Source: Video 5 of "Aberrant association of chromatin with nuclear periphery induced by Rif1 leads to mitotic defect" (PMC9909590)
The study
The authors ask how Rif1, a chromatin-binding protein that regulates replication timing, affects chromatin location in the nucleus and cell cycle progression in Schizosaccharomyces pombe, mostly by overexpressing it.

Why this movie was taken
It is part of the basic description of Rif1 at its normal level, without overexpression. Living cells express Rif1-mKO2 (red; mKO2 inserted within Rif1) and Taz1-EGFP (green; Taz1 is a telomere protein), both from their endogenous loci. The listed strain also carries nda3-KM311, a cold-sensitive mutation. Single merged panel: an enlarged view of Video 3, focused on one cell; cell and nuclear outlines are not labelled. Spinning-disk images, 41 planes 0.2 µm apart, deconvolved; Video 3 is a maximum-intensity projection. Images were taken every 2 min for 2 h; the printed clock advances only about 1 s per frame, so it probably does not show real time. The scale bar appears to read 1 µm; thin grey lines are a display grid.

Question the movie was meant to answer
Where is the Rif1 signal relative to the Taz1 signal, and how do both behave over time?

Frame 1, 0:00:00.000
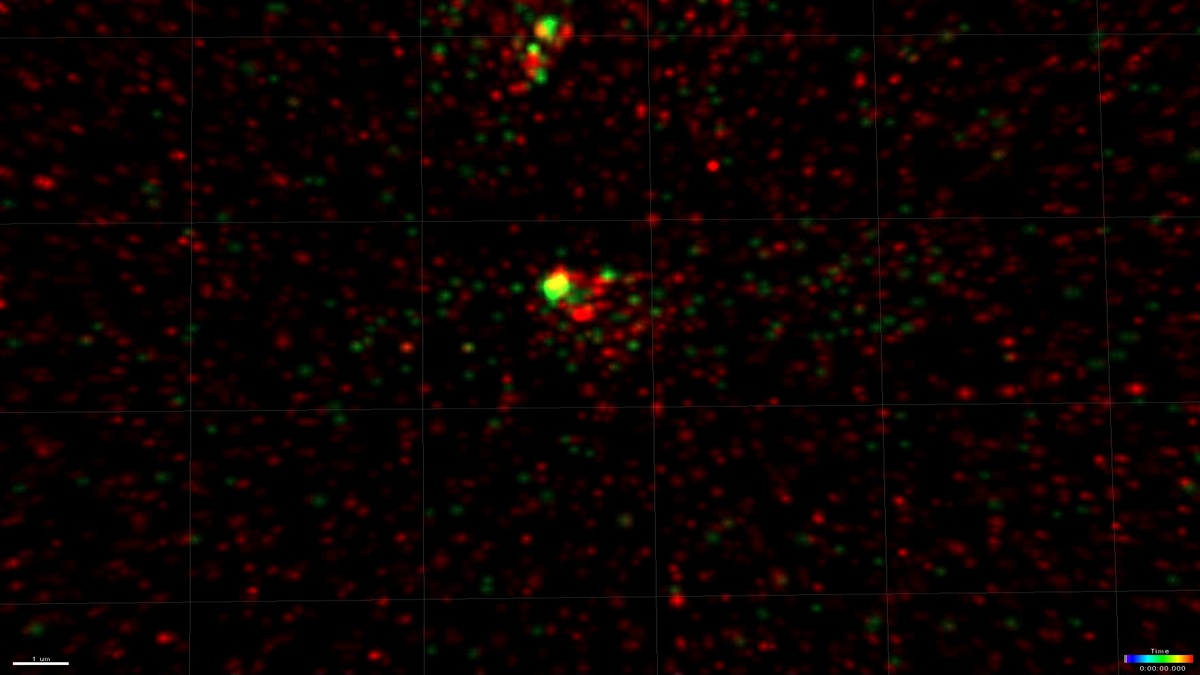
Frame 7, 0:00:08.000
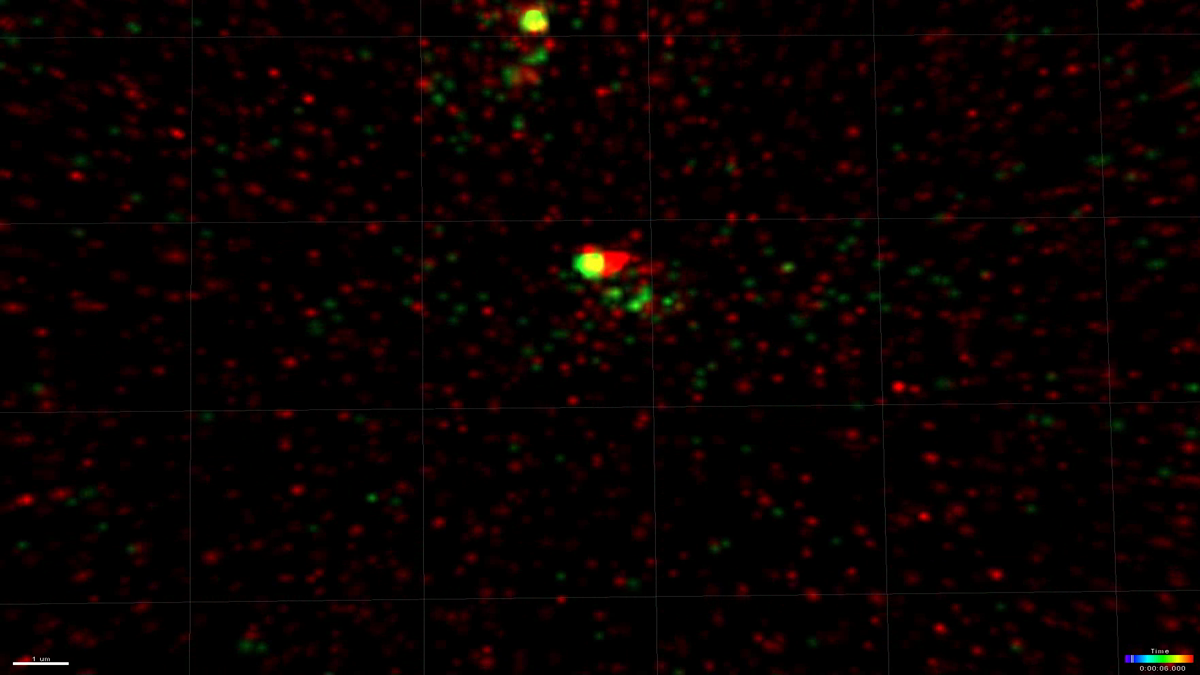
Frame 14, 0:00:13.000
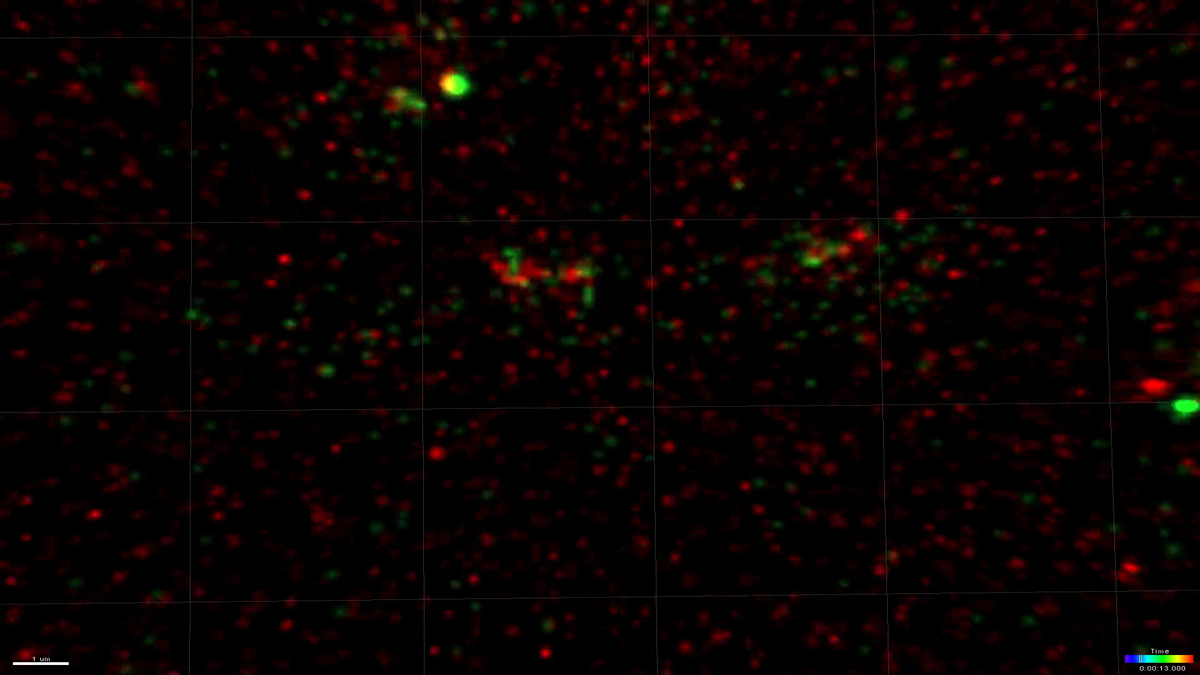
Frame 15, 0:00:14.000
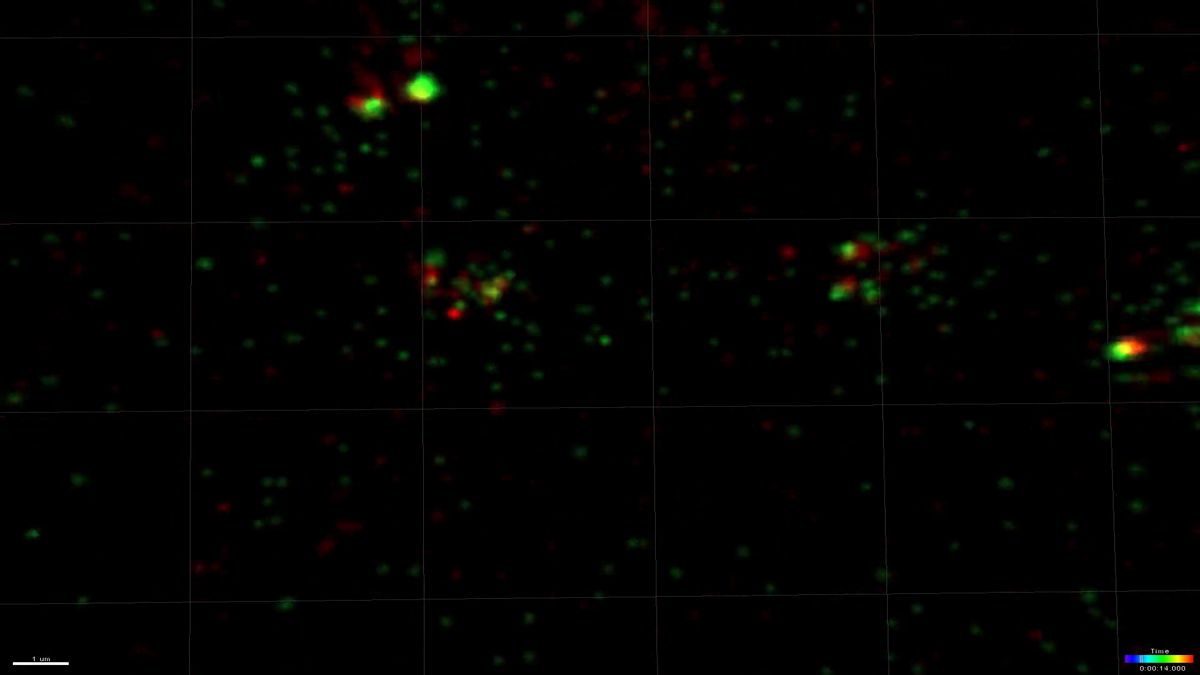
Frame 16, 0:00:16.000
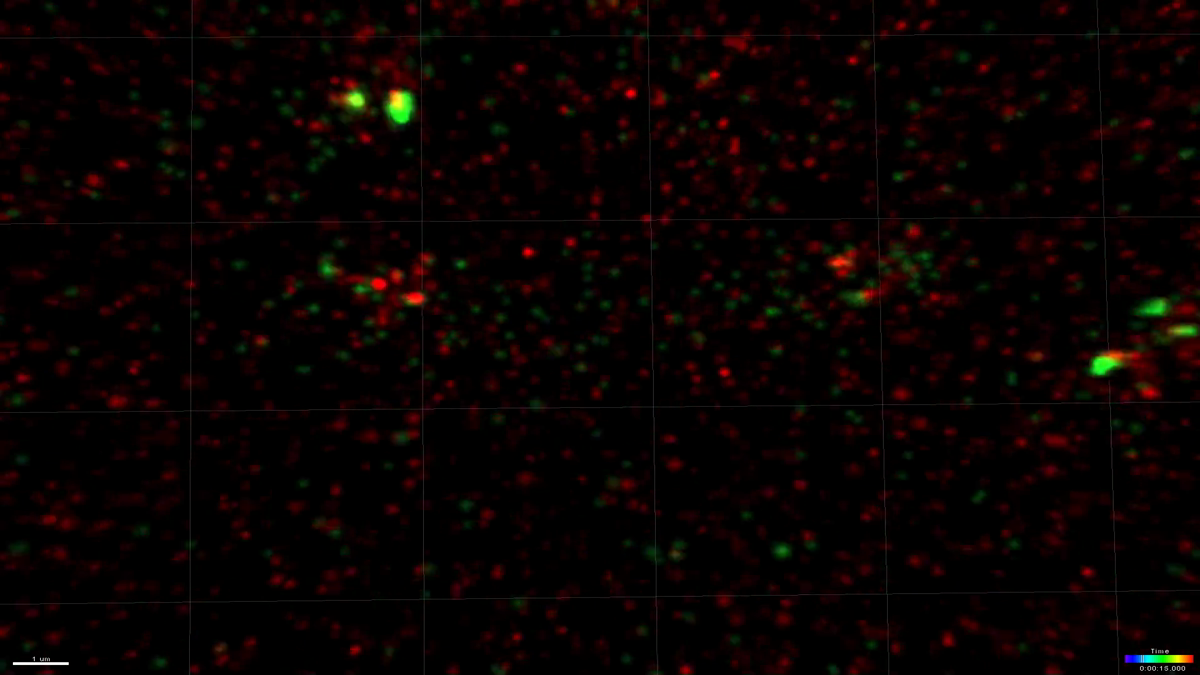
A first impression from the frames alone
A dense Rif1 body forms at the telomere cluster, is next seen at a weaker telomere group, and is gone as the telomeres scatter. Seen: at frame 7 Rif1 extends past the main Taz1 focus as a bright, nearly Taz1-free body. At frame 9 the main focus has only a Rif1 rim, and the strongest Taz1-poor Rif1 patch sits next to a weaker Taz1 focus more than 1 µm away. By frames 10-12 there is no body and both proteins are scattered. Established: in other work, condensed 'knob' chromatin next to subtelomeres is seen in interphase and lost in mitosis, and Rif1 has non-telomeric sites. Inference: the body could be Rif1 on a knob-like or subtelomeric domain that disassembles at mitotic entry, or Rif1 passing between telomere groups. It could also be two unrelated bodies, nuclear rotation, or movement between channel exposures.

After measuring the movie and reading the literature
Bright Rif1 patches off telomeres before nuclear division
In one yeast nucleus, bright patches of the protein Rif1 lie beside or away from the telomere marker in the minutes before the nucleus divides; similar, mostly weaker patches appear in other nuclei, and nothing shows a patch moving between telomeres.

The tests that would settle what these patches are (a subtelomeric or DNA marker, simultaneous two-colour imaging, raw stacks aligned to division) cannot be run on these videos. What follows is one nucleus in detail, plus counts from the same field.

In that nucleus most Rif1 lies on the dominant telomere focus, but some does not. At frame 7 a Rif1 lobe nearly free of Taz1 extends about 0.4 µm from the telomere peak, the largest Taz1-free Rif1 area in Video 5. At frame 9 a separate patch sits 0.5 µm from a weak Taz1 focus and 1.4 µm from the main one. Only 1 of 1573 background grains reaches half that size, and the channels show no global shift. The patches are real features of the displayed data, though saturated and projected.

The story built on them is weaker. Offset Rif1 is already there at frame 6, and frame 1 has another Taz1-free body. At frame 8 the second patch coexists with a Rif1-filled main focus, which is still full at frame 9. Smaller patches last through frame 11. Formation at frame 7, transfer and sudden loss at frame 10 are not shown.

The scattering of telomeres at frames 10-12 is real, and with division seen at frames 13-14 it fits known declustering between prophase and metaphase.

Separated Taz1-poor Rif1 peaks are not special to this stage: 108 of 497 other nucleus-frames (22%) have one, and one nucleus shows them in 11 of 14 frames without dividing by frame 23. That 22% is not background-corrected, the counts are not independent, and peaks as bright as the one at frame 8 are rare (2 of 497). The source paper already describes non-telomeric Rif1 foci, taken as Rif1 on chromosome arms, but calls them minute. A bright case of that class in a Rif1-rich nucleus is the simplest account, at about 60%.

A knob-like domain is possible: knobs neighbour Taz1 and disappear in M phase, and Sgo2 leaves the telomere vicinity just before segregation. But there is no marker here, and the body is intermittent where knobs are steady in G2.

One weak lead remains. Of 5 dividing nuclei, 3 had a very bright Taz1-poor body roughly 8-12 min before, 1 did not and 1 was untestable; one non-dividing nucleus also had one. The threshold was set afterwards, and higher total Rif1 could explain it. Loss of red signal after frame 14 prevents use of later divisions.

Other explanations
The deciding tests (subtelomeric lacO, DNA or Sgo2 marker, simultaneous two-colour imaging, many raw 3D stacks aligned to anaphase) cannot be run on these videos.

1. Knob or subtelomeric Rif1 domain dissolved at mitotic entry (about 15%). For: knobs lie close to Taz1, one or two per nucleus, and vanish in M phase; Sgo2 leaves the telomere vicinity just before segregation; 0.4-0.5 µm from Taz1 fits. Against: knobs are consistently seen in G2 whereas this body is intermittent over frames 1-6; Taz1-poor patches remain at frames 10-11; no marker.

2. Rif1 transfer between telomere groups (about 3%). For: only the order of frames 7 and 9. Against: main and second signals coexist at frame 8, and the main focus is still full at frame 9. Two-minute sampling cannot follow a body.

3. Motion between channel exposures (about 12% as a main contributor). For: could stretch frame 7; exposure order is not stated in the Methods passage read. Against: no global offset; frame 7 red covers the Taz1 focus and extends past it; at frame 9 the main focus is aligned while another patch is 0.5 µm from Taz1, so no single shift explains both. Not excluded for this nucleus alone.

4. Noise, saturation or deconvolution spots (about 5%). For: red grains are common and peaks saturate. Against: 1 of 1573 background blobs reaches 300 px, and that one (frame 14) lies where a daughter of the central nucleus is, so it may be signal.

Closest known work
Nearest for the Rif1 foci: PMC9909590 (source; passages and Fig S5 opened). Same: non-telomeric, dynamic Rif1 foci in these movies. Differs: called minute, no cell-cycle timing.

Nearest for the scattering: PMC10662949 (opened, passages). Same: Taz1-GFP goes from one focus to up to six between prophase and metaphase, credited to Reyes et al. 2015. Differs: the passages read do not discuss Rif1.

What is left as new: only that large, bright Taz1-poor Rif1 patches were seen before division in 1 nucleus in detail and may precede it in 2 more.

PMC4525289 (opened, passages): condensed knobs next to Taz1 and subtelomeric heterochromatin, lost in M phase. Differs: DNA bodies; no Rif1 passage returned.
PMC4737732 (opened, passages): Sgo2 at subtelomeres mainly in mid-G2, leaving just before segregation, needed for knobs; Taz1 and Rif1 regulate some subtelomeric late origins. Differs: no Rif1 body in the passages read.
PMC11148042 (opened, passages): Rif1-GFP in the anaphase midregion, barely visible in wild type. Differs: later stage and place.
PMC6565636, PMC3989773, PMC11228871 (listing only): Rif1 at late origins, PP1, a mitotic Rif1 function.

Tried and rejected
Rejected readings
- Global red-green shift.
- Background noise for the large blobs.
- Transfer of one body: no support, since patches coexist at frame 8.
- Main focus reduced to a rim at frame 9, and abrupt loss at frame 10: both wrong.

Measurements that went against my reading or failed
- Brightness: only 2 of 497 other nucleus-frames reach the central nucleus's frame 8 value, against an ordinary focus.
- The offset of the main focus in Video 3 did not pick out frame 7 (0.21 µm, 66th percentile), against the observation; at that resolution the extension is blurred.
- The Taz1-poor test scored frames 7 and 9 of the central nucleus as 0: those patches touch Taz1 signal at that resolution. It therefore misses bodies of the very kind claimed, and field frequencies are for separated peaks only.
- The matched background control was lost to output truncation.
- The first nucleus list contained non-nuclear seeds; the filtered version is used for frequencies.
- Frames after 14 are unusable as negatives.

